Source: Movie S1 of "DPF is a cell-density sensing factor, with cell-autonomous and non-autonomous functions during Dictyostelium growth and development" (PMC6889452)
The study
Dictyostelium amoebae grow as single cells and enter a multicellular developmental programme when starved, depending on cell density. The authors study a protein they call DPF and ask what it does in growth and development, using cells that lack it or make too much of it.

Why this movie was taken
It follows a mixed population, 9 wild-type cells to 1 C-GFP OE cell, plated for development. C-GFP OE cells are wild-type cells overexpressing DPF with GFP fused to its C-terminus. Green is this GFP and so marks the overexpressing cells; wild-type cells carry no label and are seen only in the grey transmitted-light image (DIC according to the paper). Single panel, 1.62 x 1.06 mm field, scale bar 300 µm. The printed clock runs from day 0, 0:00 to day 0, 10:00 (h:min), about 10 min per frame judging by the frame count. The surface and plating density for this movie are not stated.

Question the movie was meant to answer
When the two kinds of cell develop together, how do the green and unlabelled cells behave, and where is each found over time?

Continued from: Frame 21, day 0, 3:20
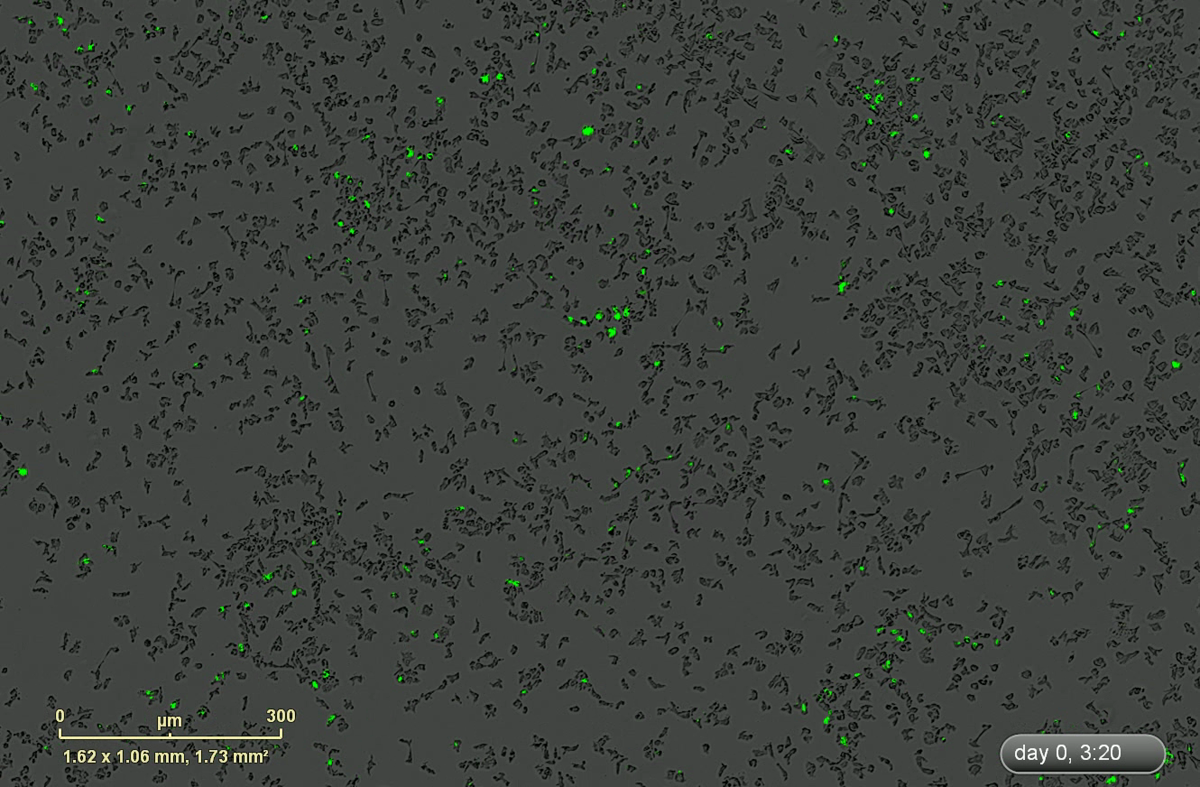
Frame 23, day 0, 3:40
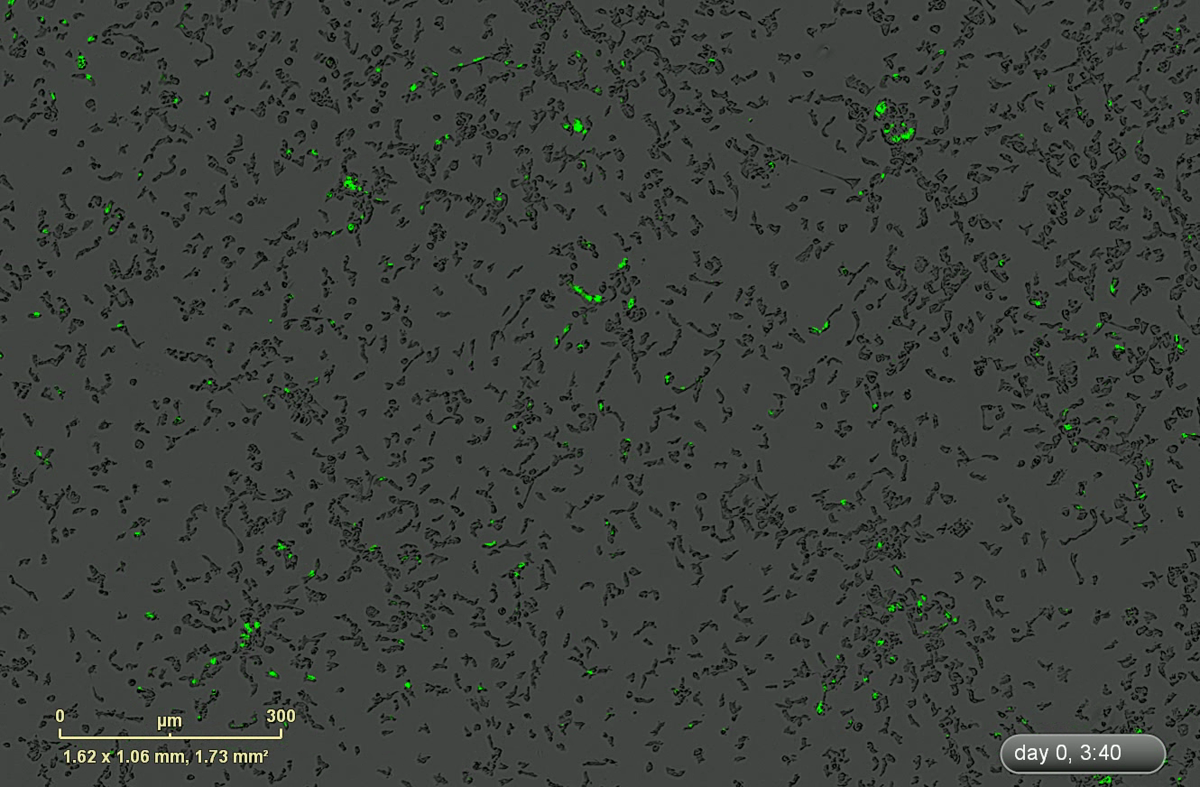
The amoebae now make end-to-end contacts across the field and begin to build compact centres. Between 3:30 and 3:40, many wild-type cells become slender and join short chains, while crowded wild-type patches right of the middle and at lower left thin out. This fits chemotactic polarity and strengthening contact-site adhesion, probably driven by cAMP relay, though the chains do not yet form long streams converging on shared centres.

DPF overexpressers stand out in the tightest groups. At upper right, a loose mixed group draws together by 3:30 and becomes a small rounded aggregate by 3:40, with overexpressers along much of its edge and wild-type cells among them. Smaller overexpresser-rich groups tighten at upper left and lower left, while the cluster near the middle stretches into a curved file. These cells may signal or become adhesive sooner, or prefer one another, but some began as neighbours. Many overexpressers remain scattered, so any sorting is partial.

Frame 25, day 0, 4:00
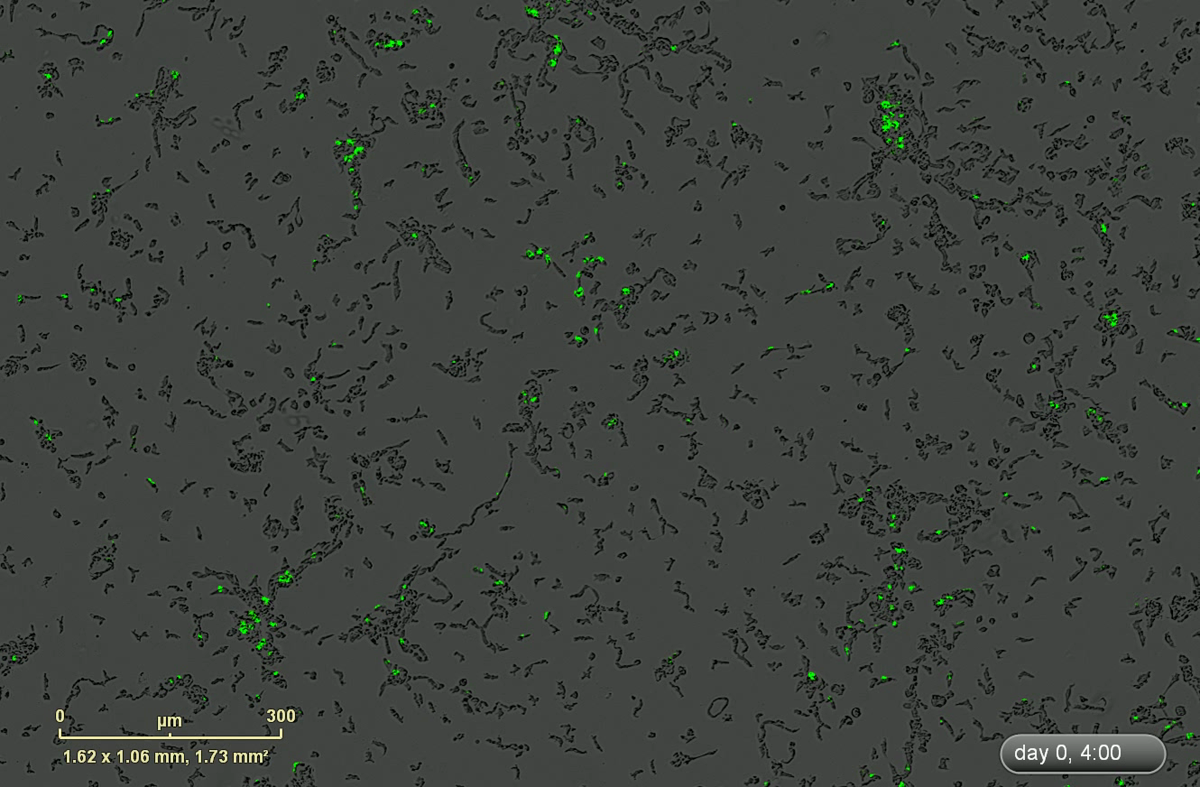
The amoebae have moved from short end-to-end chains into true streaming, with files that now lead into centres while the ground between them empties. This fits cAMP relay strong enough to orient cells over many cell lengths, with adhesion holding them head to tail, though the movie reports neither directly.

DPF overexpressers are concentrated in several early centres. At upper left, a loose group extends at 3:50 and by 4:00 has an overexpresser-rich head with a tapering tail; at lower left, a stream of mostly wild-type cells reaches a centre with many overexpressers. The upper-right aggregate loses its rounded shape but gains wild-type cells and a long trailing file. Overexpressers may signal or respond earlier, or adhere preferentially.

Overexpressers do not guarantee a centre, however: the middle file breaks into short pieces. Mostly wild-type cells also form long files, notably below the middle. The very bright, previously static overexpresser probably now travels to join cells gathering above it.

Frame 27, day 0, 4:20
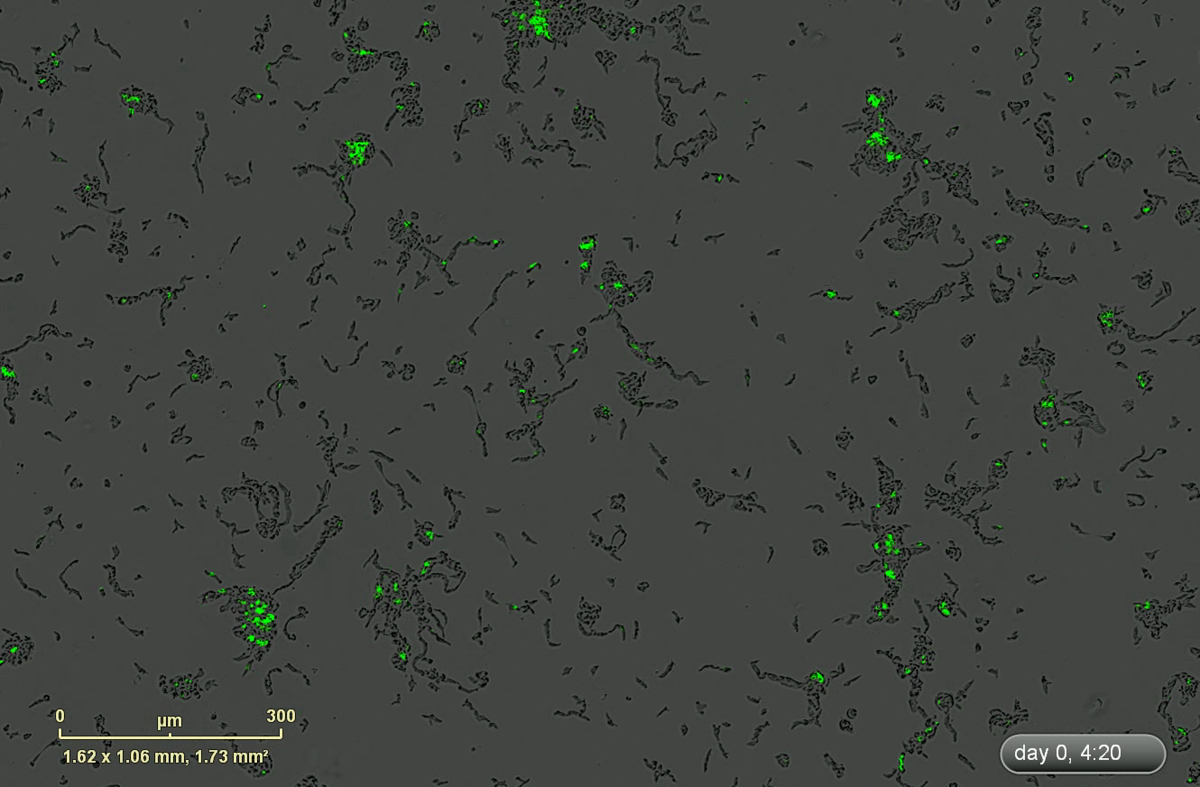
The amoebae are now feeding streams into centres, and cells of the two kinds occupy increasingly different places within them. At upper left, DPF overexpressers draw into a compact head while mostly wild-type cells trail behind. At the top edge, overexpressers pack together among many wild-type cells, and the lower-left centre tightens as its mostly wild-type stream persists. Overexpressers may reach centres first or adhere more strongly to one another; position alone cannot separate these.

Structures are still being remodelled. The long file below the middle is lost by 4:10, and by 4:20 cells nearby form a mixed centre with radiating arms. The upper-right overexpressers divide into several clumps, while wild-type cells gather beside them. The broken middle file has partly regrouped into small overexpresser-containing clusters, one with a long, mostly wild-type tail, so treating it as a failed centre was premature. Ground between the groups empties further, probably through cAMP-guided recruitment. A curved, mostly wild-type group near the lower-left centre shows that wild-type cells also gather without many overexpressers.

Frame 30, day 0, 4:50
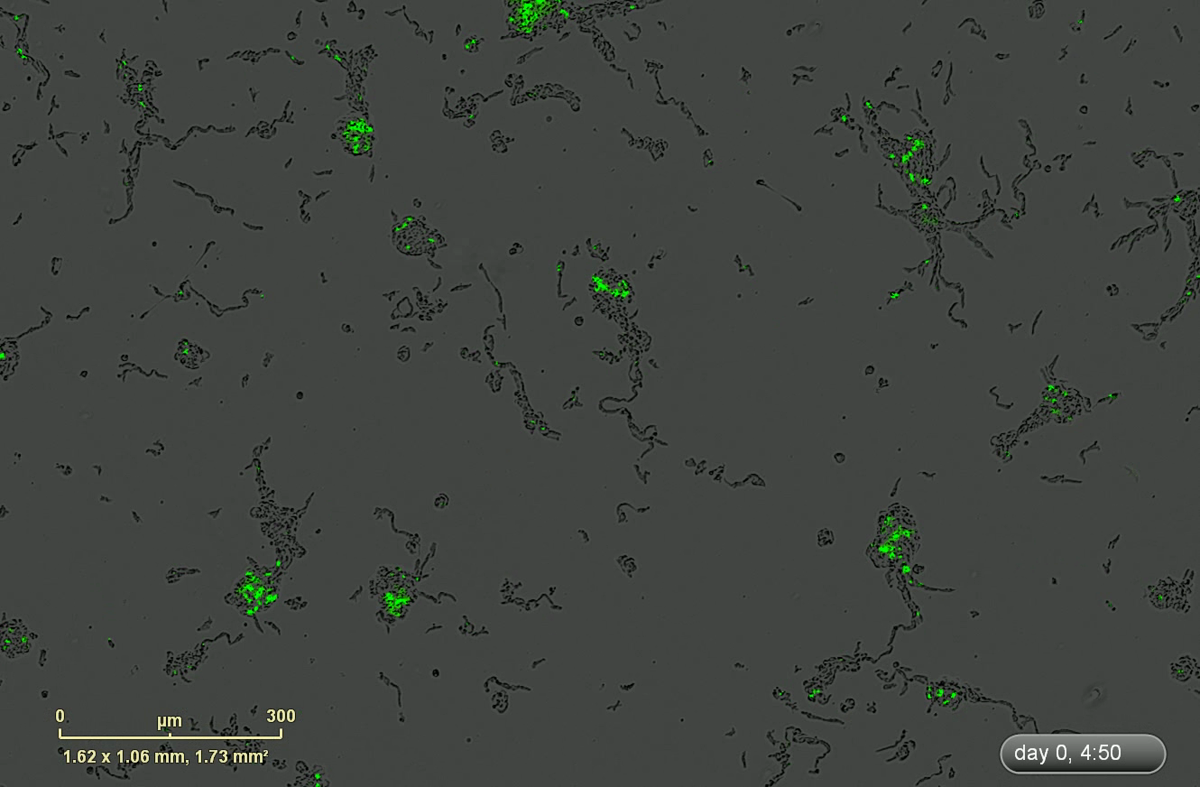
The amoebae are consolidating: neighbouring groups merge into fewer, larger centres as streams carry in more cells and the ground between them empties. In the middle, two overexpresser clusters join by 4:40 and form one head with a long, mostly wild-type tail by 4:50. At upper right, the separate clumps reunite and link with the wild-type group below, whose arms become radiating streams. Probably the stronger cAMP sources are capturing cells from weaker ones.

Overexpressers also become more concentrated within centres. In the mixed centre beside the lower-left one, they are scattered at 4:30 but packed together by 4:50, with wild-type cells around them. Early arrival alone does not easily explain this; stronger mutual adhesion or a stronger chemotactic response could.

The curved wild-type group near the lower-left centre did not remain independent, as I had implied: it bunches, stretches toward that centre and becomes its thick tail. Some wild-type-rich files elsewhere remain unattached.

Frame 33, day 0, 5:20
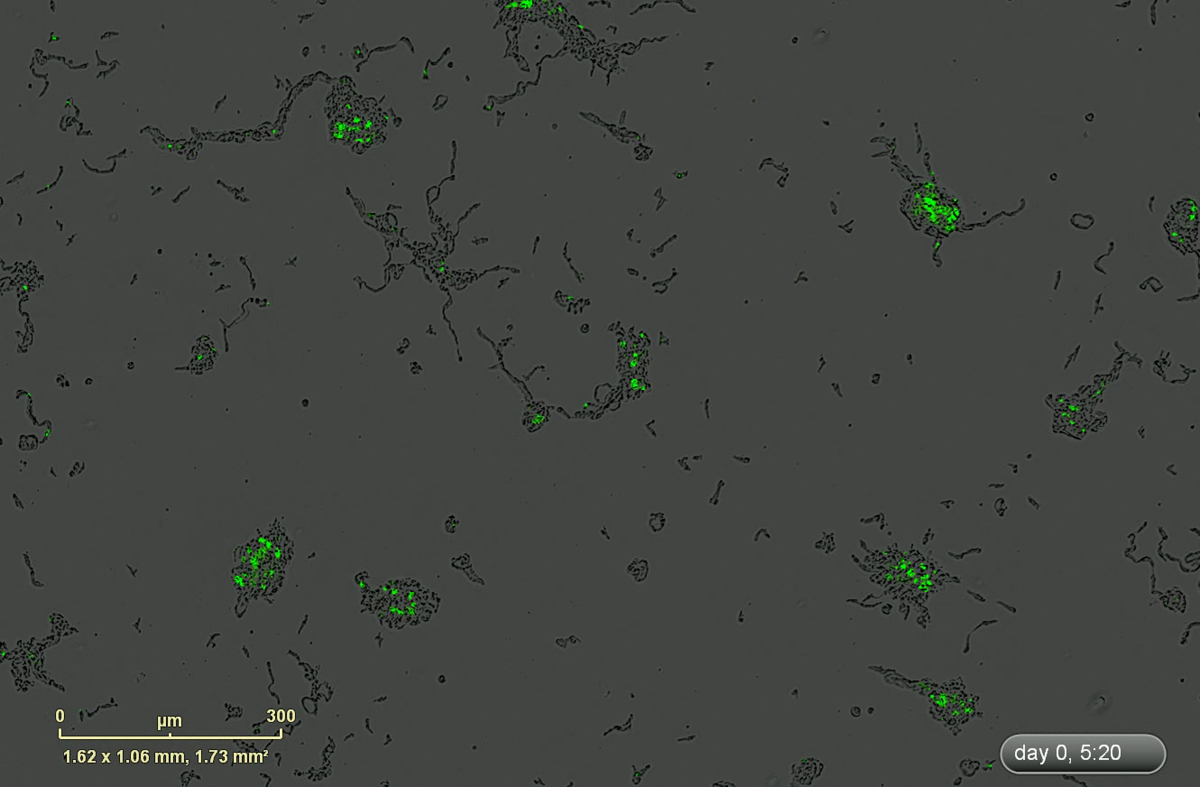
The amoebae are drawing their streams into compact aggregates, still flat enough for individual cells to be told apart. At upper right the radiating arms feed in and shorten, though a few remain at 5:20. At lower left, the thick tail is absorbed into an oval group, and at upper left a separate mixed file attaches as a long, mostly wild-type stream. These moves fit continued cAMP-guided chemotaxis, with cell adhesion holding the recruits.

The centres are not yet fixed. The lower-right one rounds up by 5:10, then loosens by 5:20 with elongated cells around its edge, perhaps as cohesion falls between signals. The middle head shifts about 100 µm along its former tail and then links to a neighbouring small cluster, so that tail did not simply drain into a stationary source.

DPF overexpressers remain strongly enriched in the aggregates: they make up about a quarter of the cell area in dense cores but less than 1% of the area of cells left alone on the ground. Their concentration has stopped rising, however: they spread out in the upper-left and lower-left aggregates, while repacking centrally at upper right by 5:20. A new star-shaped centre left of the middle is mostly wild type, so abundant overexpressers are not required.

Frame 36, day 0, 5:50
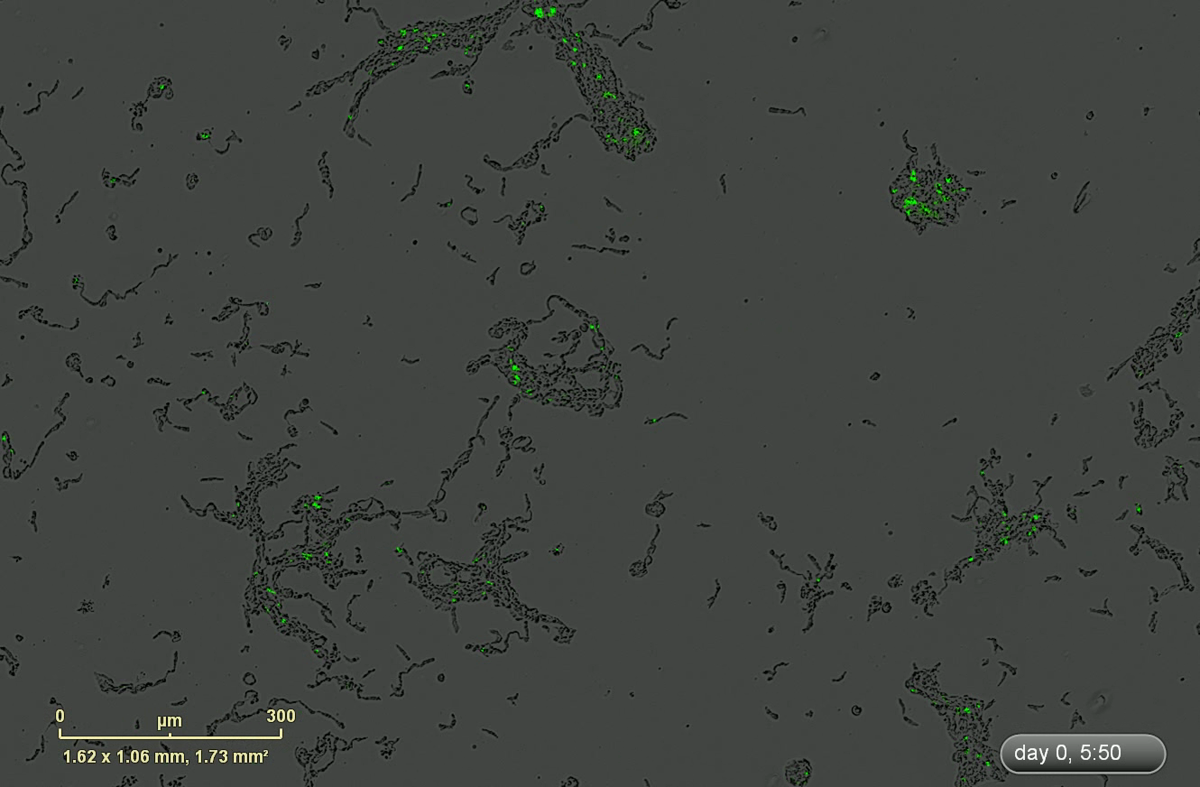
The amoebae are reversing much of their compaction: aggregates loosen into streams and hollow rings all over the field. The lower-left one is still compact at 5:30, sprouts arms by 5:40 and is a branching network by 5:50. Its neighbour opens into a ring, and the two joined middle clusters form a curved band that almost closes into a loop. In other work, rings form when cells follow cAMP waves rotating around an empty core; falling adhesion or competing sources could also open aggregates, and this movie does not separate these. As they open, the ground that had been emptying since 4:00 stops clearing, and the cells cover more of it again.

The top-edge centre itself draws out into a broad column of cells that advances into the field from 5:30. The upper-left aggregate stretches toward it and joins it as a second broad stream, suggesting capture by a stronger source. The upper-right aggregate stays round until 5:40, then loosens.

DPF overexpressers disperse along arms and rings among wild-type cells, with only small clusters left. Their number in view hardly changes while each has fewer overexpressing neighbours, so this is real spreading and not only the continuing loss of GFP. Their central enrichment was therefore reversible, which argues against permanently strong mutual adhesion.

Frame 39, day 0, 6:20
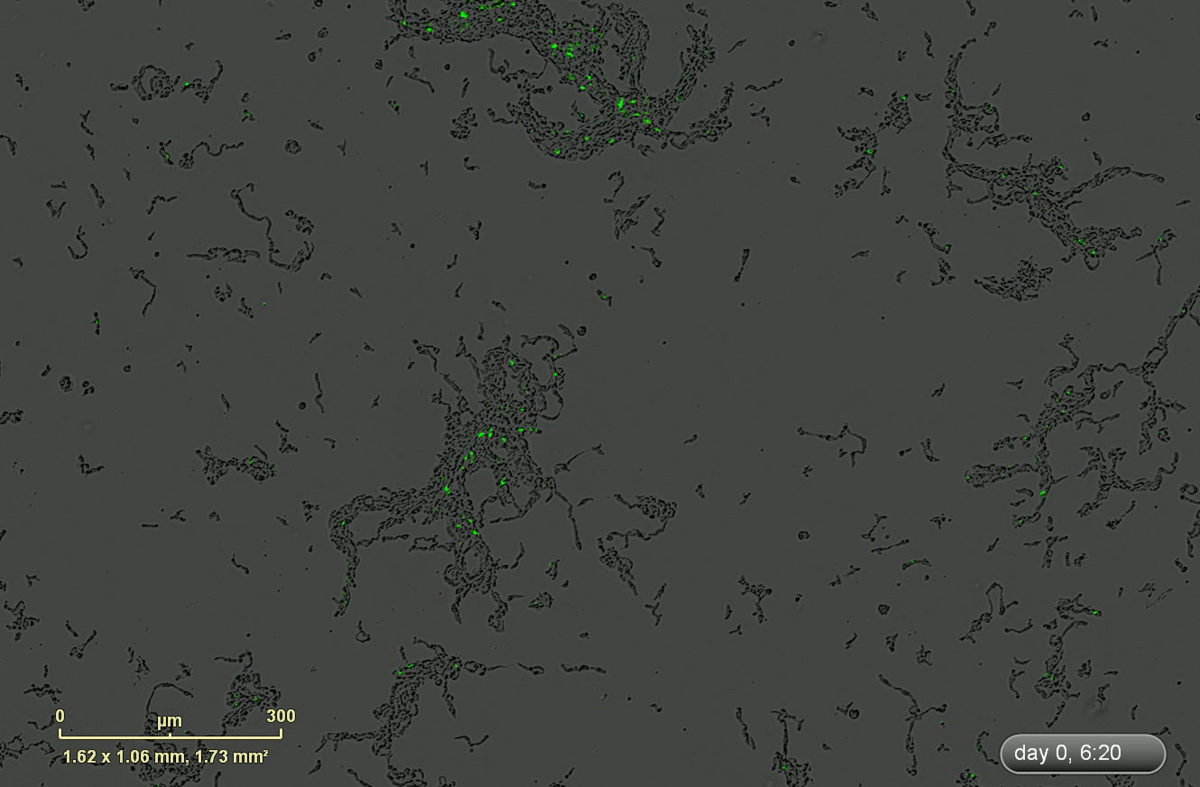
The amoebae keep joining into larger streaming networks, but these networks do not yet compact into stable mounds. By 6:00 the middle ring has opened into a hook and the lower-left network has drawn partly into a spindle, linked to a small group beneath the hook by a thin file. By 6:10 a thick stream connects hook and spindle, and the neighbouring former ring has joined as a side branch. By 6:20 all three form one broad, perforated network. This fits chemotaxis with cell adhesion reinforcing cell-to-cell links, while signalling centres probably still compete. The middle ring's brief life weakens the case for a lasting rotating wave there.

Elsewhere, the upper-right aggregate and lower-right centre spread into branches. Near the top edge, DPF overexpressers crowd the stream's rounded lower end at 6:00, then lie along it as curved arms form. They also mark junctions in the merged network, but most cells there are wild type. Enrichment therefore recurs without fixed sorting.

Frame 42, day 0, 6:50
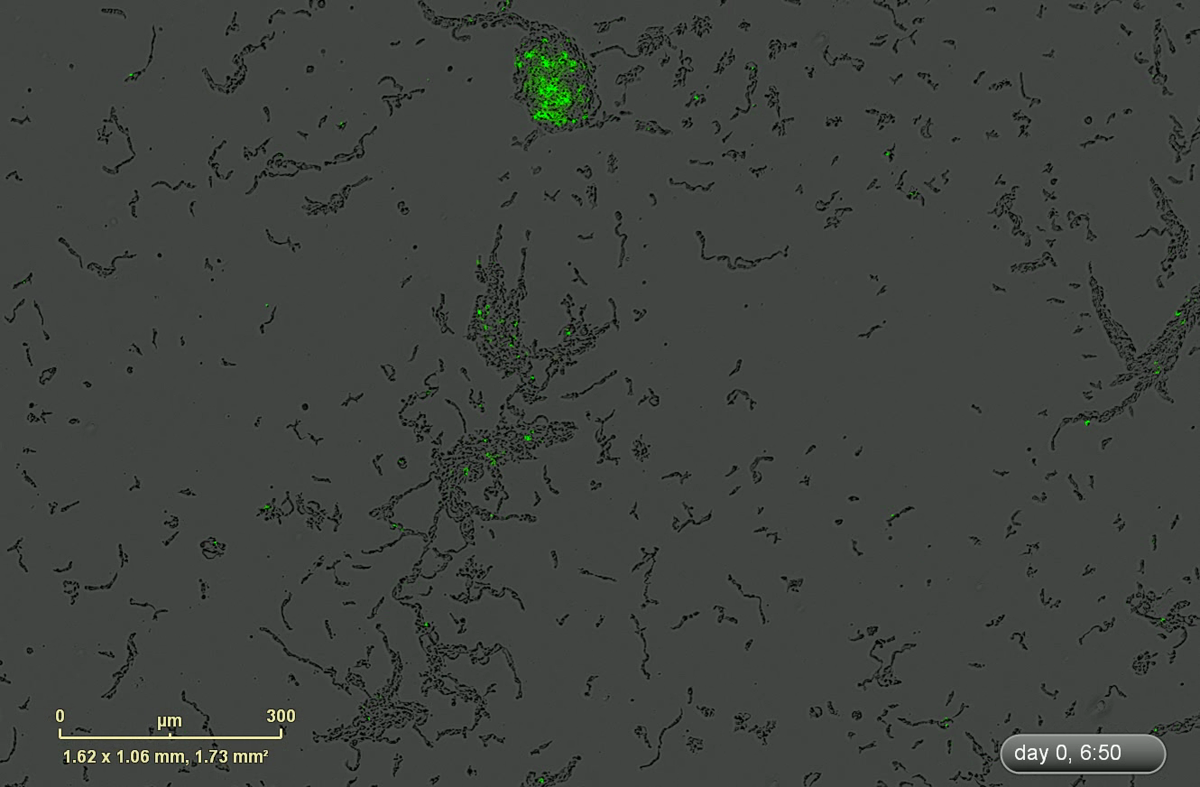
The amoebae now build the first convincing mound, while other centres still fail to hold. Near the top edge, the curved arms close around a gap by 6:30, fill in to an oval aggregate by 6:40 and contract to about 115 by 145 µm by 6:50, with a mostly wild-type stream still joining it. Stronger cAMP attraction and rising adhesion probably pull cells together and pile them up.

Inside this mound, individual DPF overexpressers are scattered among wild-type cells at 6:40, but at 6:50 GFP covers much of the core, leaving a dark rim. The signal there more than triples in 20 minutes while the rest of the field loses little, so bright cells arriving from within view cannot explain it. Probably the piling cells add up their light, which brings dim overexpressers into sight where the mound is thickest and leaves its thin rim dark. New DPF or cells entering from beyond the top edge remain possible. The pattern is therefore not evidence that the two kinds have sorted.

The middle network rounds up a similar head by 6:30, containing overexpressers, yet it opens into forked arms by 6:50. The upper-right network breaks into short files. Such break-up repopulates the ground: single cells are markedly more numerous than at 5:20, and nearly all of them are unlabelled.

